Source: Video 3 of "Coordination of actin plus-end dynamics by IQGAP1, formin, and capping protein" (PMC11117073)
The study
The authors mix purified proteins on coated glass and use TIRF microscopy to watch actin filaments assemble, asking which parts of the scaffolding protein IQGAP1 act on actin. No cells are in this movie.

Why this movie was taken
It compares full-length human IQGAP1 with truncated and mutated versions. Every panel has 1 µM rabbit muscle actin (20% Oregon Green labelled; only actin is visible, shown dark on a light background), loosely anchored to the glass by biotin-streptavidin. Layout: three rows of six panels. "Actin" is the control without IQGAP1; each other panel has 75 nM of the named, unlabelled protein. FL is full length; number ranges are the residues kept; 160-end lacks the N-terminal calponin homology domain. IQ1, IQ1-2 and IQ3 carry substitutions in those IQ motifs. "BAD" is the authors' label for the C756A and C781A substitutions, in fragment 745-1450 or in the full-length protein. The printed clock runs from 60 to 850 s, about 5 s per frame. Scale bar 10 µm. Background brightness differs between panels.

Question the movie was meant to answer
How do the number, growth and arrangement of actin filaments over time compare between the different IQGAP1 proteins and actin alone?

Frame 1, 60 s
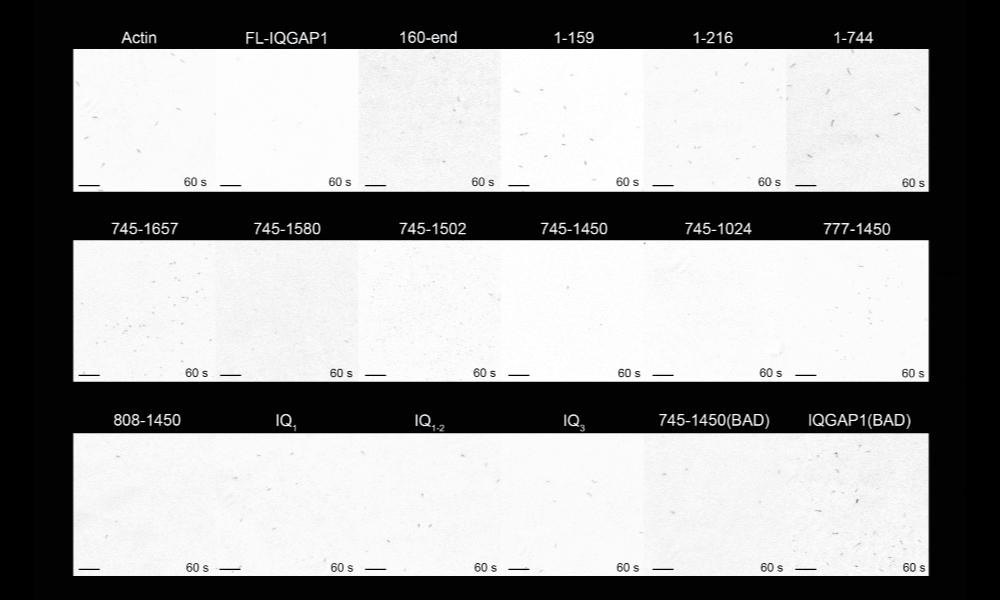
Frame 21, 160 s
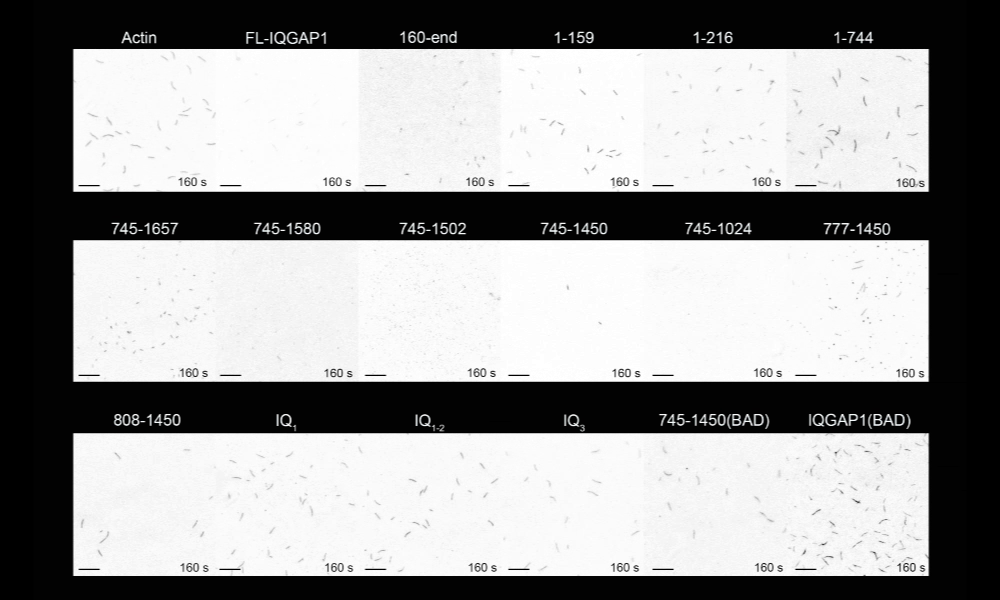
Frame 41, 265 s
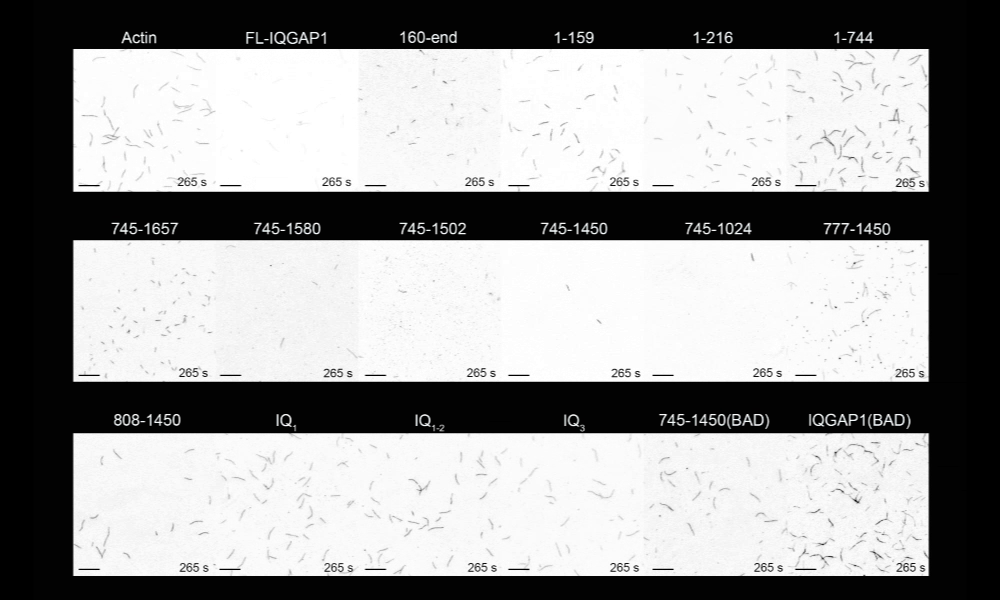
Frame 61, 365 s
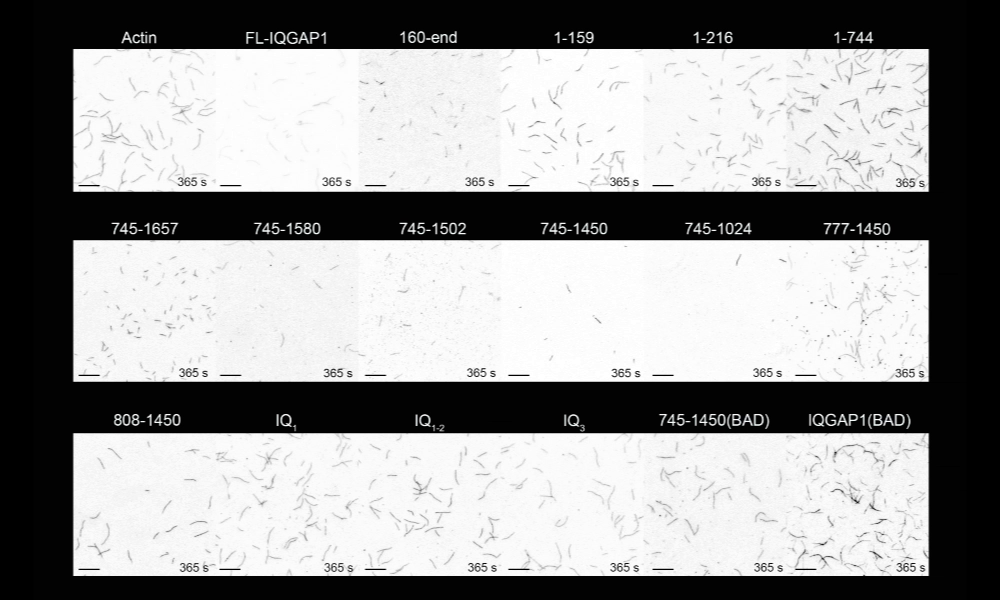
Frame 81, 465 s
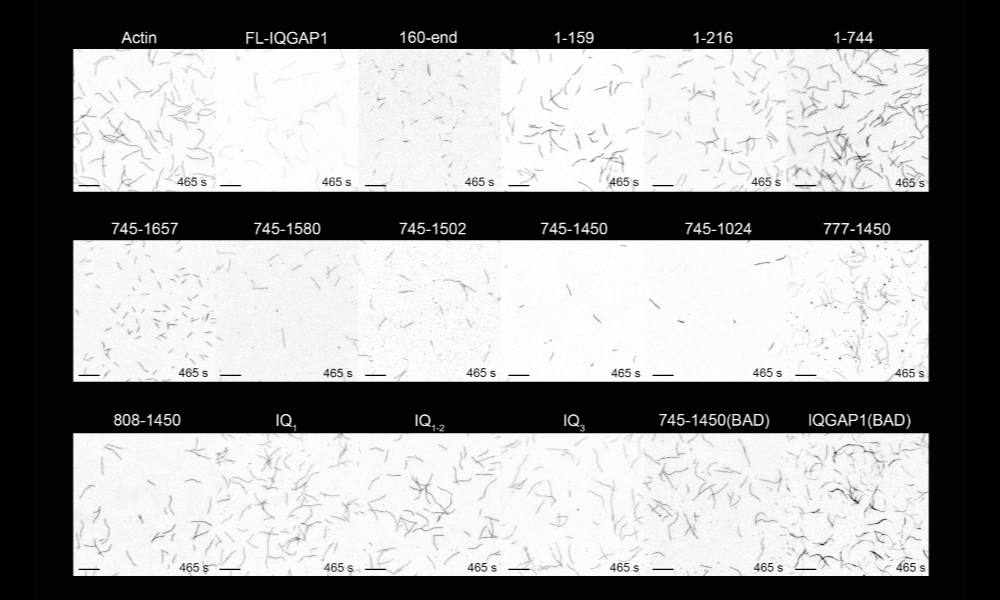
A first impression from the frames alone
IQGAP1(BAD) starts with more filaments than actin alone, but its established filaments later nearly stop lengthening. Seen: filaments are more numerous than in the control at 60-160 s, grow until roughly 265 s, then slow; by 565-850 s the dark segments hardly change length or position while faint new filaments fill the gaps. 745-1450(BAD) does not show this early excess or late stall so clearly. Established: loss of barbed-end inhibition alone should restore control behaviour. Inference: the full-length mutant may also promote seeding or capture through its N-terminal half, and bundling, local monomer use or residual end binding may then limit growth. The faint late filaments argue against complete monomer depletion.

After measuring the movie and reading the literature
Mutant IQGAP1: crowded start, slower but continuing growth
In the single field shown, actin with the IQGAP1(BAD) mutant starts with two to four times more filaments than actin alone, and its dark filament stretches later look frozen, but in most traced cases fainter tips go on growing from them, more slowly, so growth slows and does not generally stop.

Two tests that this claim needs could not be run: a second IQGAP1(BAD) field, and an unselected census of filament ends after 565 s. What follows describes one field, and its late paths were chosen where growth was visible.

The crowded start is seen. At 70, 100, 125 and 160 s BAD holds 33, 51, 56 and 63 objects, actin alone 10, 15, 22 and 27. BAD is at least twice actin in 16 of 16 threshold-time comparisons. An earlier start does not explain it, since BAD objects are short (5.6 px) when there are about 30, and actin reaches 27 only at 12.3 px. The cause is untested. Scaled for area, BAD is only about 1.3 SD above the mean of the paper's own actin-only fields, read by eye from Fig. 1F. Field or preparation variation is therefore the favoured explanation. Wild-type IQGAP1 shows no such excess, nor does the N-terminal half, 1-744, each in single fields.

The late stall is better described as slowing. Dark stretches stay in place. In 5 of 12 hand-drawn kymographs a faint tip leaves the dark stretch and advances to about 600 s, and in 5 of 6 readable paths a tip still advances after 560 s. Against this, J stops near 400 s, T is flat from 130 s, and (17,62) is flat from 460 to 845 s. Late BAD tips move at about 3.7-5.3 subunits per second, below all four 745-1450(BAD) tips (6.8-9.3), and automated tracks also slow, 8.8 to 4.4. So the first reader was right that growth slows more than in the comparison panels, but not that established filaments in general nearly stop.

An automated test called 5 of 26 BAD segments still and 0 of 12 in IQ1. That difference is not significant, four of the five have growth at or beside them in a check, and in a later window BAD (4 of 15) and IQ1 (3 of 16) are alike.

The likely reading, inferred, is that dark stretches are bundles held near the glass, so their edge is often not the growing end. The paper shows that BAD binds sides and bundles (Fig. 3H,I) and plots modest slowing (Fig. 2D). Bundle hindrance, partial monomer loss and occasional end binding remain open as causes of the slowing. The paper, as far as read, gives no BAD filament count. The nearest other paper opened, PMC8315802, shows an IQGAP1 N-terminal fragment bending filaments, not raising their number. Replicate counts would settle the one possible novelty, which I rate at 0.15.

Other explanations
Residual end binding or long pauses: for, J, T and (17,62) stay flat and late BAD fronts are slower; against, 12 pauses in 75 filaments (Fig. 2 legend), 0.8% of filaments with BAD on ends, seeded assembly like free actin (Fig. 3A). 0.2 as a contributor.
Hindrance of growth inside bundles or by crossings: fits slower late tips; untested; 0.3.
Monomer depletion: the slowing allows some; continuing tips and new faint filaments argue against complete depletion; 0.15.
Pointed or unfavourable ends: flat single ends such as (34,49) right need no stall; likely for some, polarity not known.
Earlier start of the BAD chamber: against, objects are short when numerous; 0.05.
Detection or display scaling: BAD has the highest noise, but the excess holds at 16 of 16 threshold-time pairs; 0.05.
Preformed bright seeds: not excluded; skeleton intensity at 160 s, 10th-90th percentile, 7-81 in BAD, 16-49 in Actin.
Landing of filaments formed in solution: 1 of 8 detected new objects was >=6 px at first sight; low sensitivity, so not excluded.
Nucleation by the N-terminal half alone: against, 1-744 resembles Actin (11/15/21/23), one field.

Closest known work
PMC11117073 (source, opened): same movie; same: bundling, modestly slower elongation, few pauses. Left over: early filament number for BAD and slowing with time, each from one field.
PMC8315802 (opened, passages; nearest other paper): membrane-tethered human IQGAP1(1-678) and relatives bind and bend filaments. Same: the N-terminal half holds and curves actin. Differs: tethered wild-type fragment on lipid; filament number not addressed in the passages read.
PMC12585726 (opening of abstract only, not opened): palladin, a side binder, accelerates polymerisation. Used only as a lead for the general kind of effect.
PMC9610768 (opening of abstract only): Rng2 CHD alters filaments; different assay.
Hoeprich 2022 and Pelikan-Conchaudron 2011, cited by the source, were not found or read.

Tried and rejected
My first report said tips grow at about the rate the paper reports; after 560 s the readable BAD fronts are slower (3.7-5.3), so that is withdrawn. It also gave the 5 of 26 against 0 of 12 comparison without noting that it is not significant and did not list J, T and (17,62) as counterexamples.
Total skeleton length: rejected, saturates with overlap and bundling. Geodesic extension: crossings inflate it and its 60-degree cone misses curved growth, so it can err both ways; the earlier 'upper bound' description is withdrawn. Component tracking: biased. Landing test: too few events. Threshold fronts: jumps at crossings ignored; (45,45) and the arc path discarded.

